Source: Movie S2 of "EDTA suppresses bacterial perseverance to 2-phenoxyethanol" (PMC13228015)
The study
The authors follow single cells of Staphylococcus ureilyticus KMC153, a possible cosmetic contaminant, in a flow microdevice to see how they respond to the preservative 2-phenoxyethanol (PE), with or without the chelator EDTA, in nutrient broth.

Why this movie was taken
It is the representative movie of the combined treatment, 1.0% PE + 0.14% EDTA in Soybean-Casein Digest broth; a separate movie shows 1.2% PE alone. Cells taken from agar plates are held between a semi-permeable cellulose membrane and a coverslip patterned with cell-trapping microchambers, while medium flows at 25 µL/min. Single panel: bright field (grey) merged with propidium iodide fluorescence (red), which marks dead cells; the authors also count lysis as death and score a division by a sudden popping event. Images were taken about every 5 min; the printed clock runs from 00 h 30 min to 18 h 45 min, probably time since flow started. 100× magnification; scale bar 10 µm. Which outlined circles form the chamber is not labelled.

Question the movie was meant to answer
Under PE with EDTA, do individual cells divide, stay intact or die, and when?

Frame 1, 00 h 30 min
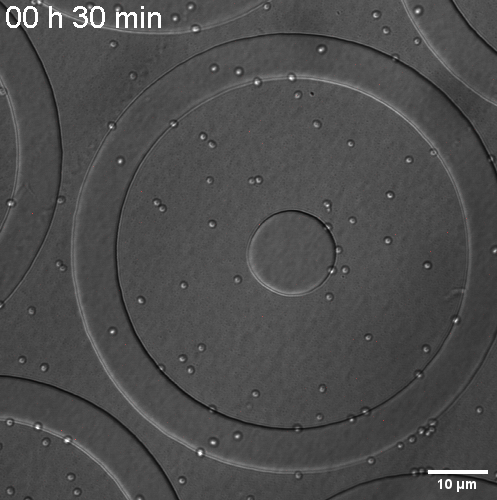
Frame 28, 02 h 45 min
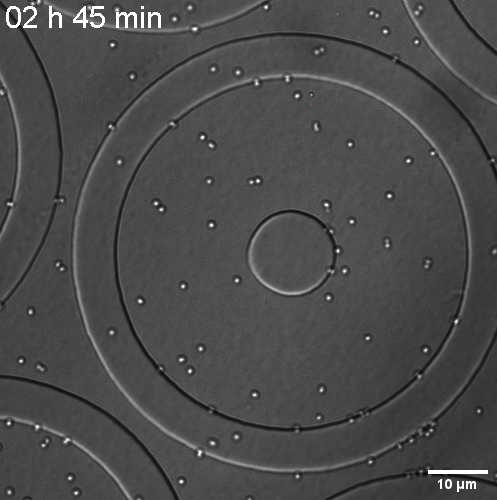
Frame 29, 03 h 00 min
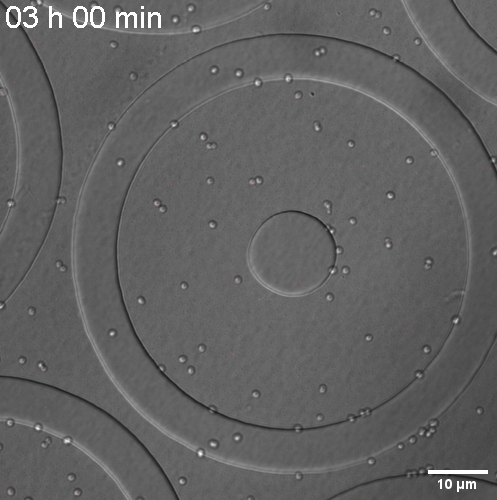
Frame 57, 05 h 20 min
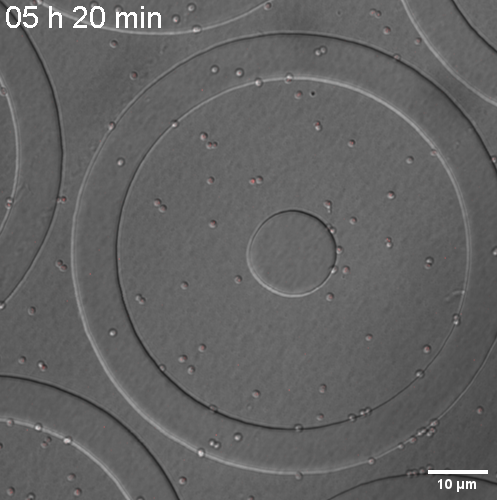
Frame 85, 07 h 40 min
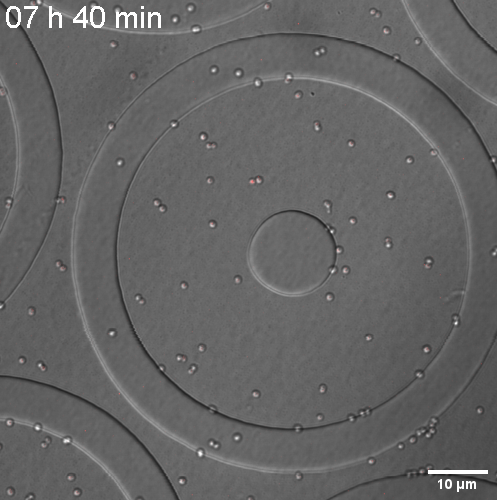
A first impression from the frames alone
One-round divisions have a long, decaying tail, with popping uncoupled from growth by many hours. Frames: about ten splits by 2 h 45 min, six more by 5 h 20 min, three by 6 h 05 min, then isolated ones near 8 h, 8 h 35 min and 14 h 50 min. No daughter visibly enlarges or splits again. Knowledge: staphylococcal popping follows septum completion and weakening of the peripheral wall. Inference: the population looks like a fixed pool of committed cells released at a falling rate, each cell's delay reflecting how far its septum or wall weakening had progressed. Stochastic wall cracking, with no ongoing synthesis, could make such a tail.

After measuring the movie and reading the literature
Treated cocci split once, some many hours late
Under preservative plus EDTA, 22 of about 87 bacteria split, each only once and ever more rarely, and the one that waited longest hardly changed size over the 11.5 hours before it split; the one-time splits and their long tail are already plotted in the source paper.

The cause could not be tested: this movie has no wall or septum label, and there is no second movie of the treatment. What can be counted is clear. Of about 87 cocci under phenoxyethanol plus EDTA, 22 popped apart: ten by 2 h 45 min, six more by 5 h 20 min, three by 6 h 05 min, then at 8:00, 8:35 and 14:50, exactly as the reader counted. Three of the 22 are less certain. None of 21 pairs followed to the end split again; one pair vanished at the focus jump between frames 28 and 29.

The tail is ordinary. Waits fit one exponential, mean 3.4 h, and a last event this late is expected in 28% of such samples. A constant rate shared by all cells is rejected, but a rate fading in every cell fits as well as a fixed committed pool. The reader's fixed pool is therefore possible, not shown.

Popping without recent growth rests on little. Nine pairs and 29 unsplit cells showed almost no area change late in the movie. Only five splits allow a before-measurement, four of them over less than three hours. The fifth, the 14:50 splitter, was already about 20% larger than its neighbours at 3 h 20 min and changed area by about 6% over the next 11.5 hours. A second size measure gave an 8% rise, slightly outside the spread of unsplit cells, so slow growth is not ruled out. In the phenoxyethanol-only movie the same measure rose clearly before division in 4 of 4 cells, though focus drifts there.

Evidence for prior commitment is mixed. At 3 h, four of five cells about to split were larger than the unsplit median (p=0.036, uncorrected); at the start, size predicted nothing (p=0.37). Septum closure, wall weakening and cracking remain inference from S. aureus work. Faint red over nearly all cells says nothing on death.

The source paper already reports the core: mother cells divide from within 1 h to 17.5 h, no daughter divides, Fig. 4C plots the thinning times and Fig. 2E the slowing count. Eye-reading Fig. 2E gives a pool of 29% and 2.7 h, close to this movie, though it may contain it. Fig. S1 shows 1.6% phenoxyethanol alone reaching a similar plateau, so limited residual division is not special to EDTA. What is added is a rate fit on 22 events and a size trace of one cell: a lead for a wall-label experiment, not a new phenomenon.

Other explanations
1. Slow ongoing cycle with little visible growth, about 22%. For: septa are invisible at 0.17 µm/px; start size does not predict splitting; the last splitter's relative area was higher at frame 30 (1.19) than in the first frames (66 vs about 58-62 px) and its second-moment length rose 8% later. Against: 0 of 21 pairs split again; area changed only about 6% in 11.5 h.
2. All cells able to split, with a hazard that falls as treatment acts, about 13%. For: fits as well as a fixed pool. Against: only the weak frame-29 size difference (n=5).
3. Mechanical artefact (flow, membrane, focus jump), about 3%. Against: asynchronous, single-frame, persistent separations; 1 of 22 coincides with the jump. One pair was lost there.
4. Splitting after death by residual autolysin, about 2%, essentially cannot tell. Faint red lies over 98% of cells by frame 57, starts at the display change, and in the last splitter averages 358 in the ten frames before splitting (cohort median 337 at frame 170) and 209 after. It marks nearly every cell, so it is not evidence of death; the paper counts 3.7% dead.

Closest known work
Nearest: PMC13228015 (source, opened): same one-round splits and tail, plotted. Left as new: only the exponential fit (22 events), the finite-pool fit and the size measurement (1 long-waiting cell).
PMC4557339 (passages): S. aureus volume grows through the cycle, septated cells are largest, splitting adds no volume; growing cells, no preservative.
PMC4999543 (passages): peripheral-ring perforations reach a critical point and trigger fast separation; no arrested cells.
PMC12607732 (passages): model of stress-triggered hydrolase activity and scission timing; theory.
PMC9973334 (opened for search terms; only a reference-list hit): growth arrest and wall remodelling; no splitting data found.
PMC6760813 (abstract opening only): ClpX and autolytic splitting; genetic.
Seven searches gave no report of hours-late popping in arrested staphylococci; limited search, not proof of absence.

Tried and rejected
Special heavy tail: not needed; exponential suffices. Start size as predictor of splitting: no effect. Red signal as a death mark: nearly all cells carry it after frame 29. Earlier size measures jump with focus and segmentation, failing to outline some pairs; thresholded area with same-frame controls used instead, but their contrary 8% rise is kept. Small steps at frames 67, 34 and 28-29, shared or weak, put down to focus. Fixed pool versus hazard falling in all cells: not separable by timing.

